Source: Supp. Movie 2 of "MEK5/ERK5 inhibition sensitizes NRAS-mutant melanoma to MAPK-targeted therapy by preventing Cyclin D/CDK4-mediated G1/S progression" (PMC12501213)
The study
The authors use human NRAS-mutant melanoma cell lines to study how the MEK1/2-ERK1/2 and MEK5/ERK5 kinase pathways control the cell cycle, using inhibitors, CRISPR knockout and overexpression. Trametinib (Tram) inhibits MEK1/2; MEK5 is the kinase that activates ERK5; Cyclin D1 and its kinase CDK4 are G1/S regulators.

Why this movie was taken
It follows living cells alongside DNA-content and protein measurements. BLM melanoma cells received scrambled guide RNA (Scr, control) or MEK5 knockout (k.o.), and stably carry empty vector (EV) or Cyclin D1/CDK4. All four were treated with Tram for 14 days, then reseeded at equal density and filmed. Phase contrast, no fluorescent marker. Panels: top left Scr EV; top right MEK5 k.o. EV; bottom left Scr Cyclin D1/CDK4; bottom right MEK5 k.o. Cyclin D1/CDK4. The clock (h:min) runs from 00:00 to 72:00 over 217 frames, so about 20 min per frame. Scale bar at bottom right; length not given in the available text.

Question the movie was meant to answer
How do cell number, division and appearance over three days compare among the four conditions?

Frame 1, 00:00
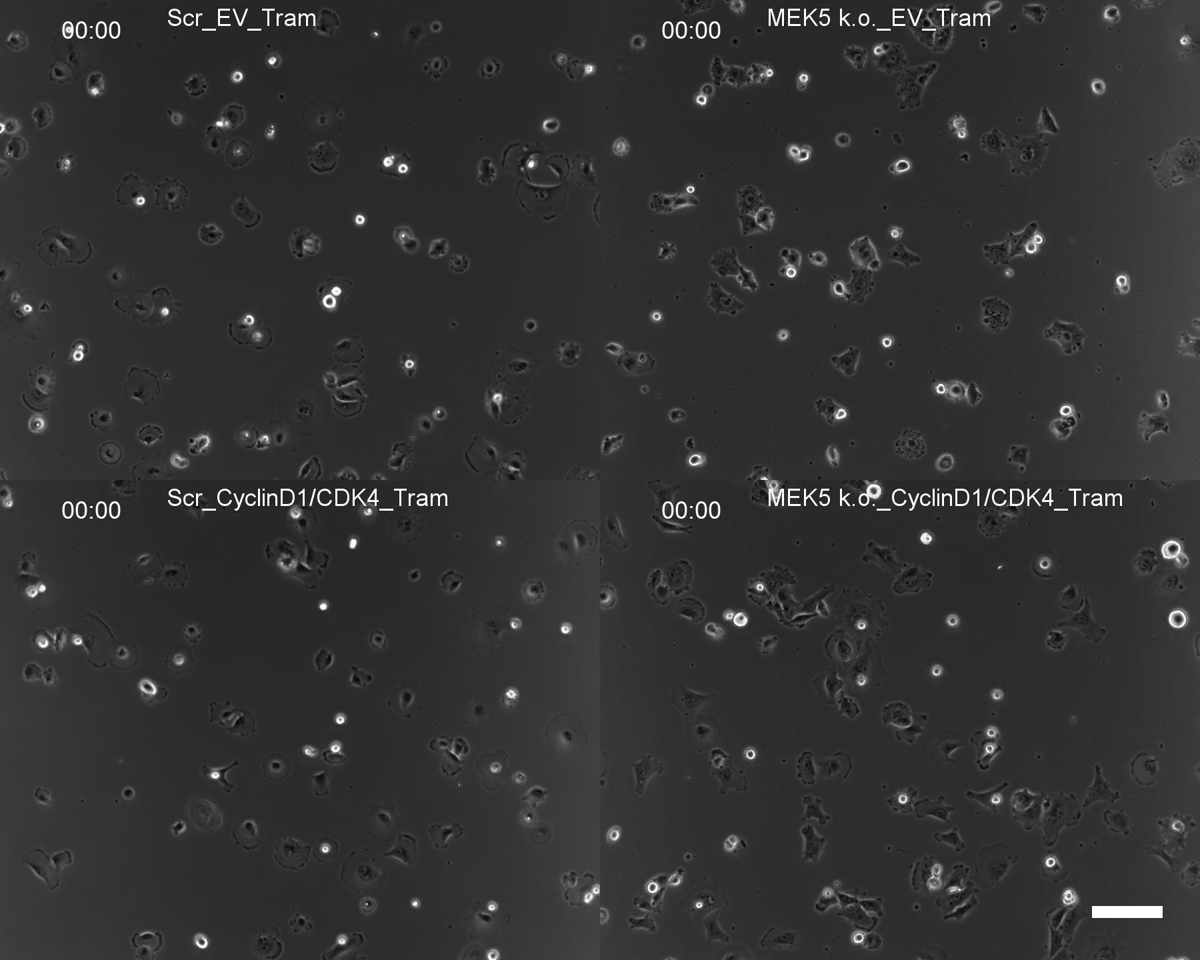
These BLM melanoma cells carry mutant NRAS, which normally keeps the RAF-MEK1/2-ERK1/2 cascade active. In other work, ERK1/2 raises Cyclin D1, which with CDK4 phosphorylates RB, freeing E2F to drive cells from G1 into S phase. Trametinib blocks this route, and the parallel MEK5-ERK5 pathway can partly sustain proliferation. The four populations ask whether losing MEK5 deepens or prolongs the arrest after 14 days of trametinib, and whether extra Cyclin D1/CDK4 restores division.

All four populations are now sparse and freshly reseeded, with mostly single cells or small clusters and much open substrate. Many cells have attached and flattened, some with a thin lamella around a thicker central body. Others remain round and phase-bright; these may be still settling, dying or in mitosis, and one frame cannot separate these. Scrambled control cells look mostly compact or disc-like, whereas many MEK5-knockout cells are more angular and coarsely textured. With Cyclin D1/CDK4, the knockout culture also contains broad, polygonal cells and seems slightly more populated, so later growth must be judged against this start. Broad spreading could reflect a senescence-like state, but recent attachment could also explain it. Whether any population is cycling is not yet visible.

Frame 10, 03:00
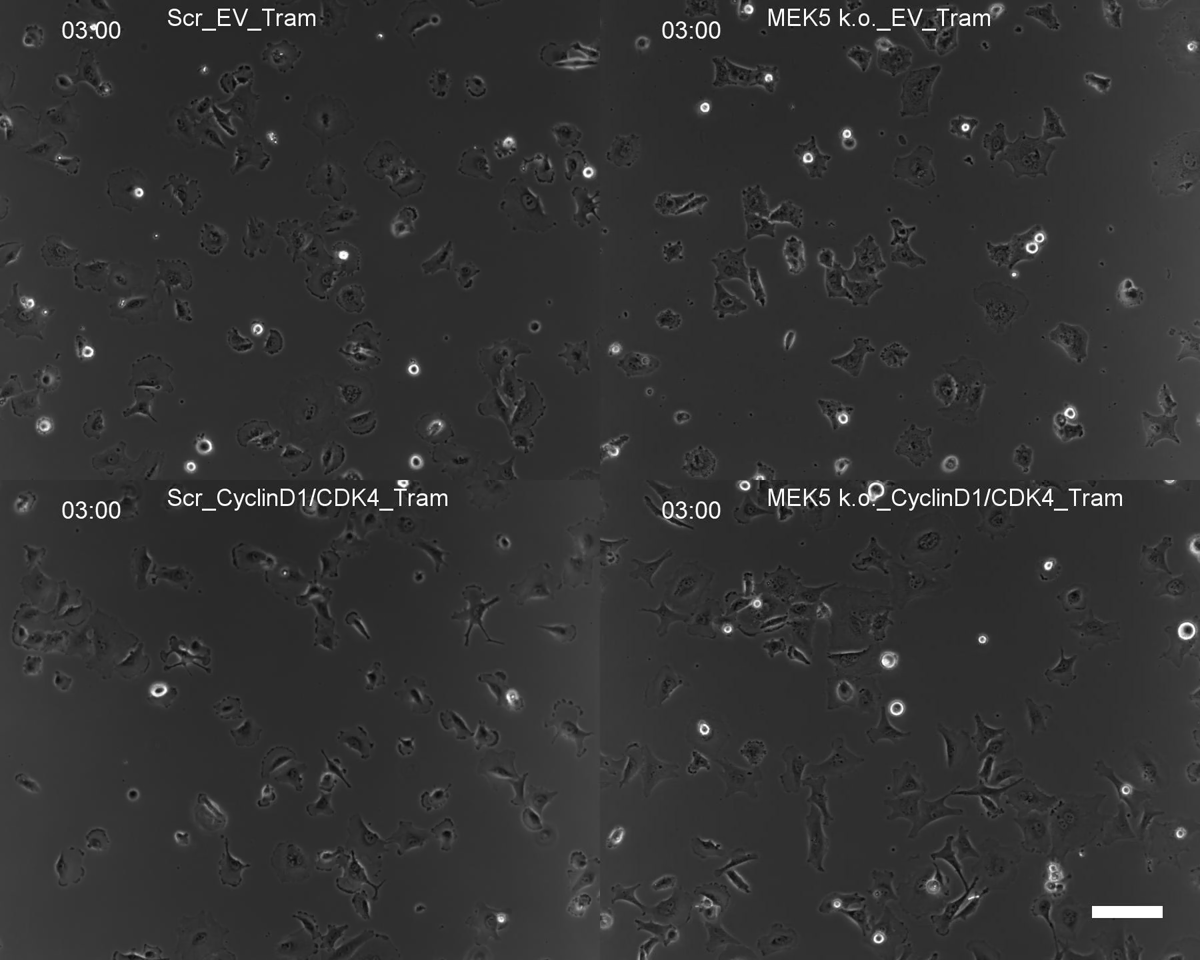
The cells are mainly finishing attachment and spreading after reseeding. Many that were round and phase-bright at the start have flattened, so settling probably explains much of the earlier rounding; a few remain round. Integrin adhesions and actin-driven protrusion are the likely machinery, and trametinib-treated cells can evidently still remodel their shape. Scrambled control cells have lost much of their disc-like form and become ruffled or angular, so part of their early difference from the knockout reflected the stage of spreading. MEK5-knockout empty-vector cells stay largely near their starting positions, while both Cyclin D1/CDK4 cultures gain more spindle and star-shaped cells.

In the knockout with Cyclin D1/CDK4, a spread cell rounds into a bright sphere between 02:00 and 02:40 and remains so at 03:00. This may be mitotic entry, but detachment or death would look similar until daughters appear. Fuller-looking fields mostly reflect spreading, and three hours is too short to compare proliferation.

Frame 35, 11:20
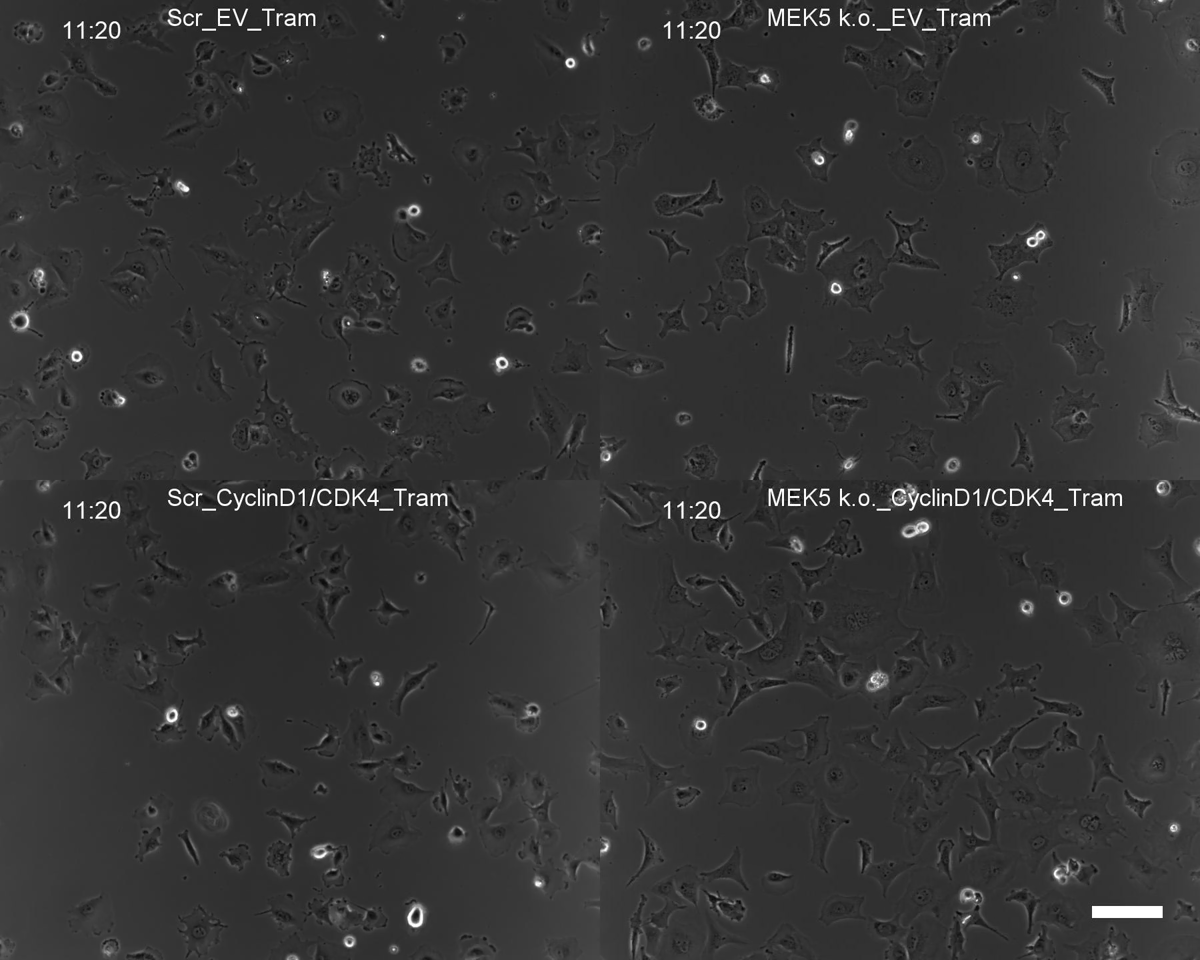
Trametinib leaves the scrambled empty-vector cells leaky: some already divide without added Cyclin D1/CDK4. One spread cell rounds by 04:20 and is two re-spreading cells by 05:40; another rounds at 09:20, pairs at 10:20 and flattens by 11:00. Both Cyclin D1/CDK4 cultures also cycle. A scrambled cell rounds by 05:40, pairs at 06:20 and is two flat cells by 07:40. In the knockout, two spheres present at 03:00 become paired, spreading cells by 05:00, and a broad cell with a large nucleus rounds at 10:20 and is a dumbbell at 11:20. Extra CDK4 activity probably sustains RB phosphorylation despite MEK inhibition, though phase contrast cannot show this.

Not all rounding is productive: a sphere that appears on a large flat knockout Cyclin D1/CDK4 cell at 05:00 blebs, is joined by a smaller body and becomes a lobed mass, suggesting death or faulty mitosis. Some broad neighbours have multiple or lobed nuclei, possibly from failed cytokinesis or endoreplication.

MEK5-knockout empty-vector cells mainly flatten further in place, and one refractile pair persists throughout, arguing against ordinary mitosis.

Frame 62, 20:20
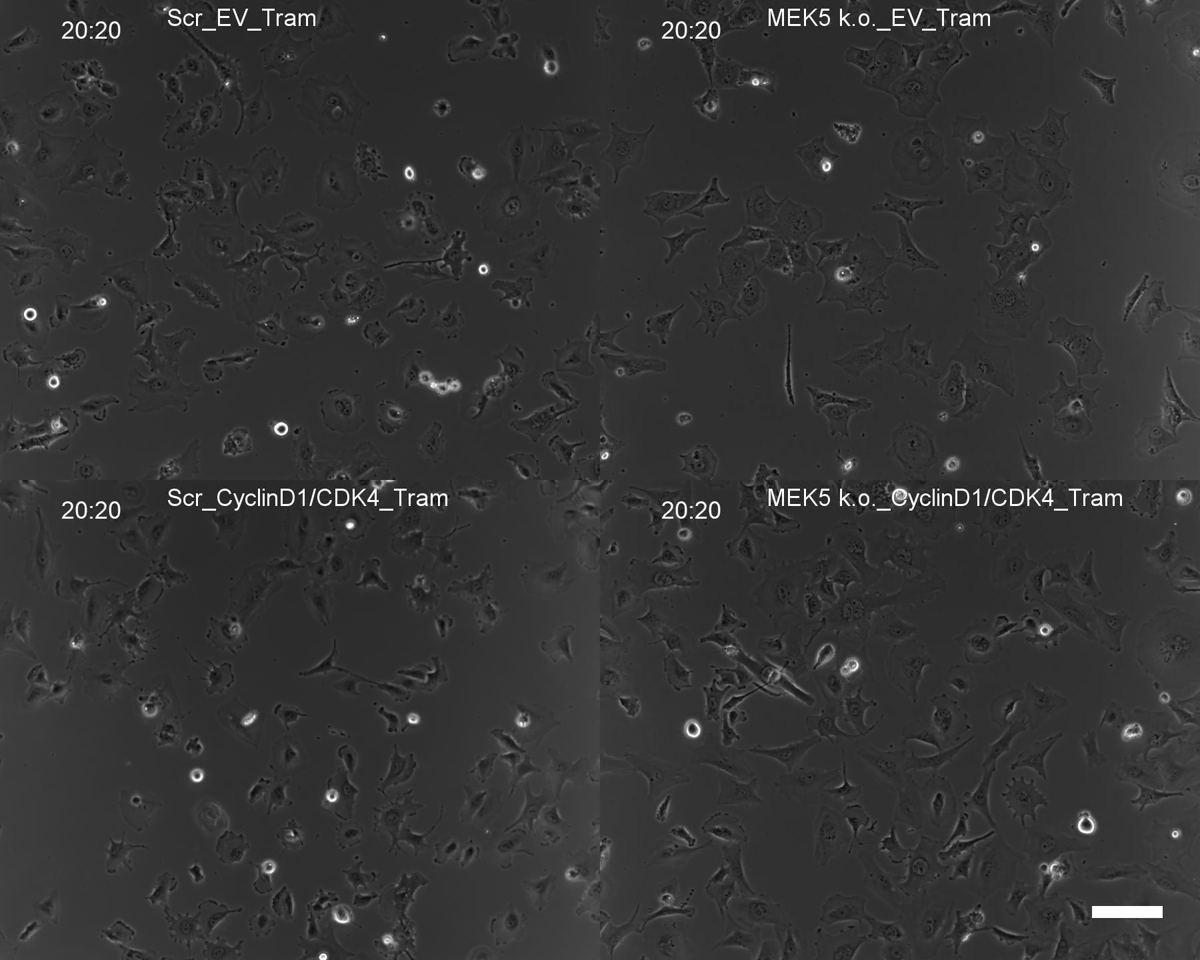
The scrambled empty-vector cells keep completing mitosis under trametinib. Four round between 12:00 and 12:40 and each splits within about an hour, most into two clearly spreading daughters by 14:00; another, round at 19:40, is a bar of two at 20:20. MEK5-ERK5 may support this residual cycling, but phase contrast cannot establish the route. One spread cell that rounds by 16:20 is still a sphere at 20:20, so exit is not always prompt.

Cyclin D1/CDK4 also sustains division. In the knockout, the doublet seen at 11:20 is two spreading daughters by 12:40; a scrambled cell rounds by 14:00, pairs at 14:40 and is two cells by 16:00. A very broad knockout cell with an oversized, lobed nucleus instead rounds by 13:40 and stays refractile for over six hours, so a polyploid cell may be held in mitosis. The lobed mass also persists.

MEK5-knockout empty-vector cells remain almost a fixed population. One member of the long-lived refractile pair attaches and spreads between 16:00 and 17:00, while the other stays round on a flat neighbour, so the pair was two late or poorly attached cells rather than daughters.

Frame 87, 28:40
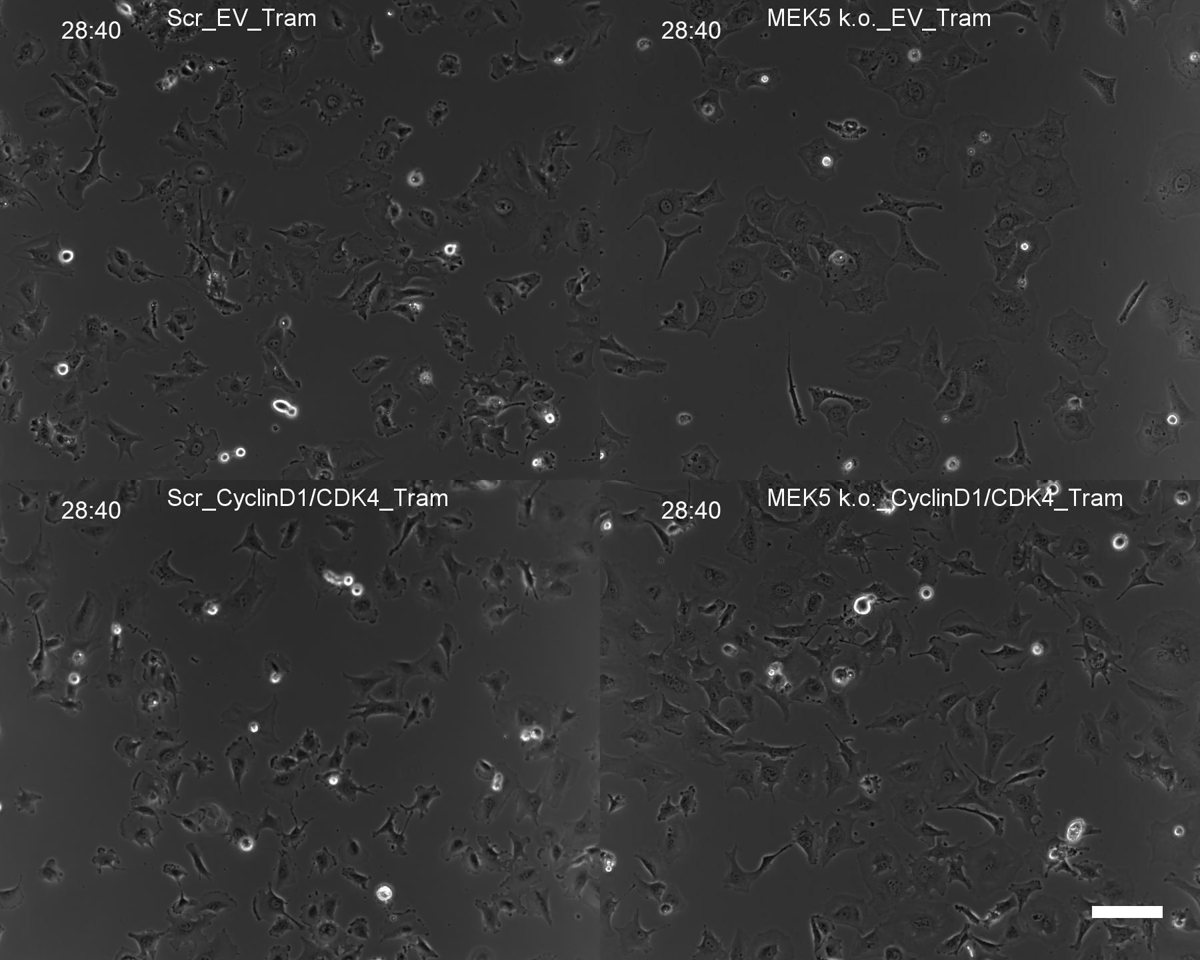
Scrambled empty-vector cells continue to divide under trametinib: the bar of two seen at 20:20 is two spread daughters by 21:00, and others round at 23:00 and 25:20 and have re-spread within about 80 minutes. One spread cell that rounded at 16:20 stays a sphere for twelve hours. It looks like a dumbbell at 28:20 because a neighbouring cell rounds against it at 27:40, not because it has reached cytokinesis; prolonged mitotic arrest is more likely.

Very large cells also exit poorly with Cyclin D1/CDK4. In the knockout, the sphere formed at 13:40 deforms after 24:20 and becomes a lobed, granular body, which fits abortive mitosis or death. Elsewhere in that culture another broad cell with an oversized nucleus rounds between 25:20 and 26:20 and stays refractile with a bulge. A giant multinucleate scrambled cell contracts at 25:00, blebs and condenses. Ordinary-sized cells still round briefly at changing sites, and both fields fill with small cells.

MEK5-knockout empty-vector cells keep their broad shapes and positions. One narrow cell wedged among them rounds by 24:40 and stays round without daughters.

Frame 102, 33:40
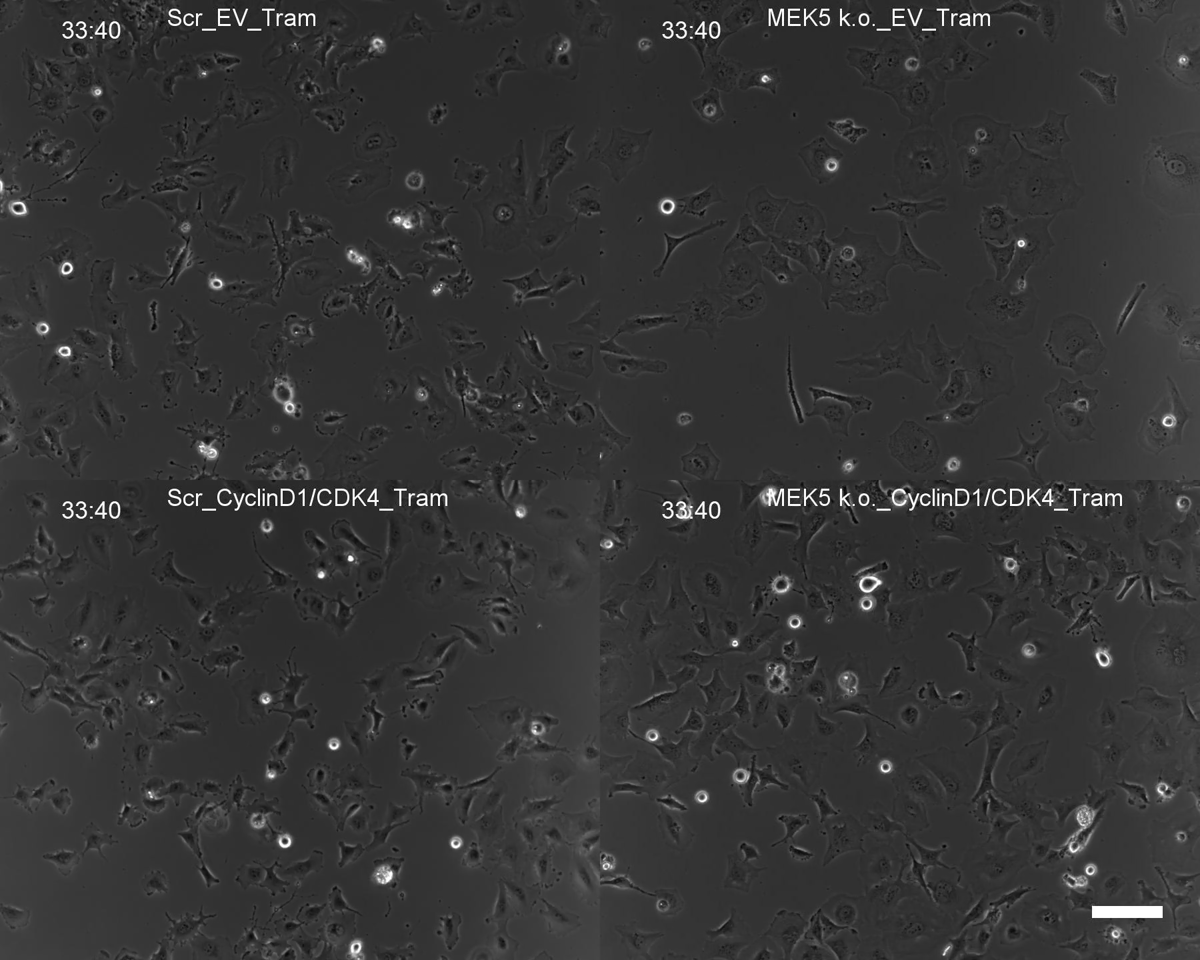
The Cyclin D1/CDK4-expressing scrambled cells show cycling that finishes promptly under trametinib. One is a bright sphere at 31:20, a touching pair at 32:00 and has largely flattened by 32:40, as expected of mitosis with cytokinesis and re-adhesion. Another splits into a doublet around 30:20. The giant multinucleate cell that condensed earlier is a smooth sphere at 29:00 but granular from 30:00, suggesting death. In the knockout with Cyclin D1/CDK4, many small cells round, pair and re-spread at new sites, while the large bleb-bearing sphere stays refractile, so failed exit is concentrated in the largest cells.

The long-arrested scrambled empty-vector sphere and its rounded neighbour become ragged from 29:00, and the larger body then swells and pales, which favours death after prolonged arrest. Other cells there keep dividing.

In the otherwise static MEK5-knockout empty-vector culture, a broad cell with a single nucleus withdraws into a bright sphere between 31:00 and 32:00, leaving thin strands, and is still round at 33:40. This resembles rare mitotic entry, so arrest may not be absolute, though detachment before death is possible.

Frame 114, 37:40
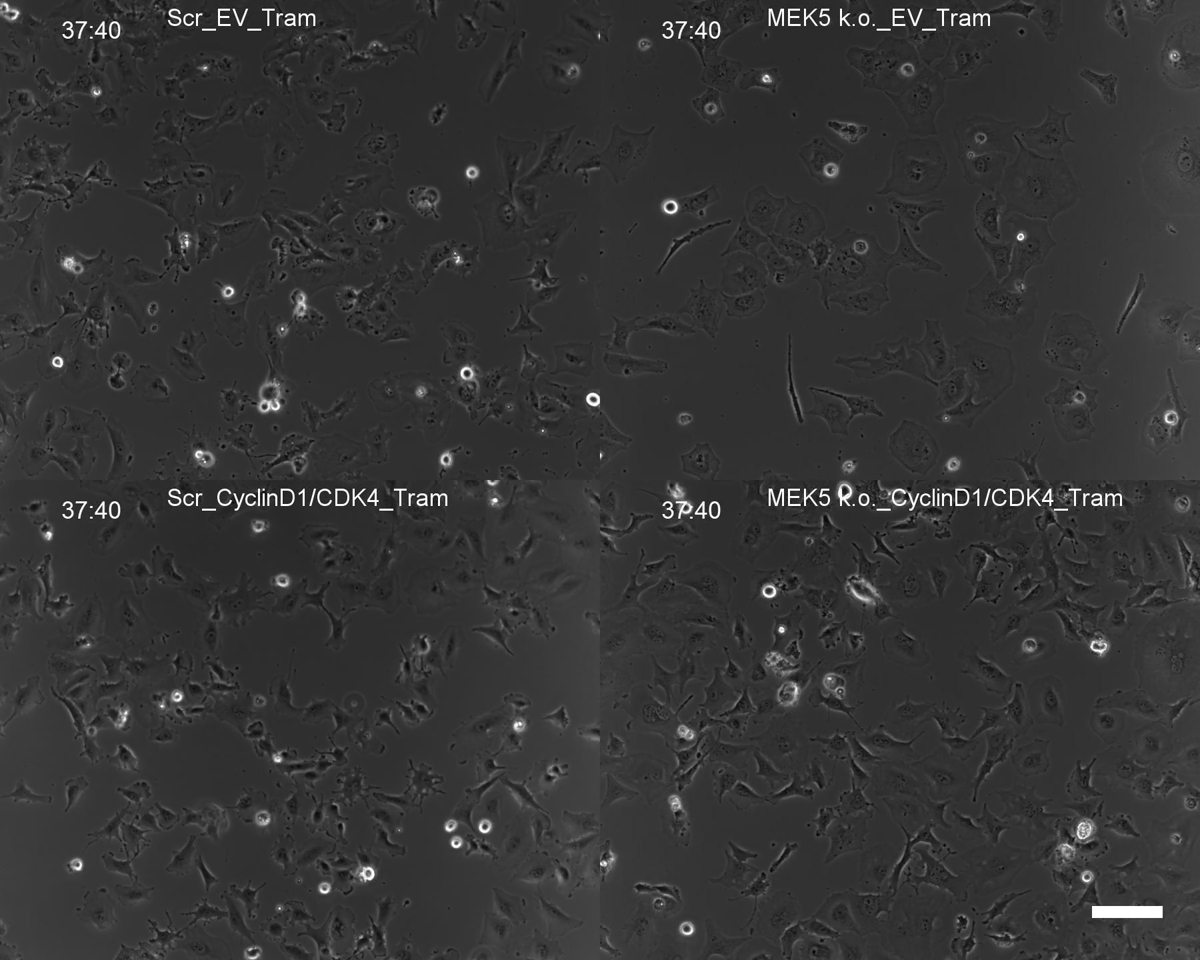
The MEK5-knockout cells carrying Cyclin D1/CDK4 now complete several divisions almost together. At least four spheres present at 33:40 are touching doublets by 34:20 and lose their brightness by 35:00, as expected of cytokinesis followed by daughter re-adhesion. Losing MEK5 therefore does not prevent productive mitosis when CDK4 is boosted. The large bleb-bearing sphere, round since about 26:00, behaves differently: it elongates by 35:40 without separating into two, so it may be slipping out of mitosis undivided or dying. The lobed bodies remain.

Scrambled Cyclin D1/CDK4 cells keep dividing at new sites, but some spheres stay round for over two hours, and the granular mass shrinks, favouring death.

A scrambled empty-vector cell migrates to a pale, dying round body, rounds against it at 36:40, splits by 37:40 and begins to spread as two cells. This is a completed division beside a corpse-like body that itself does not change.

MEK5-knockout empty-vector cells remain largely fixed. One star-shaped cell narrows into a spindle, so motility is not lost. The cell that rounded at 32:00 is still a smooth sphere, over five hours without daughters, as in mitotic arrest or detachment.

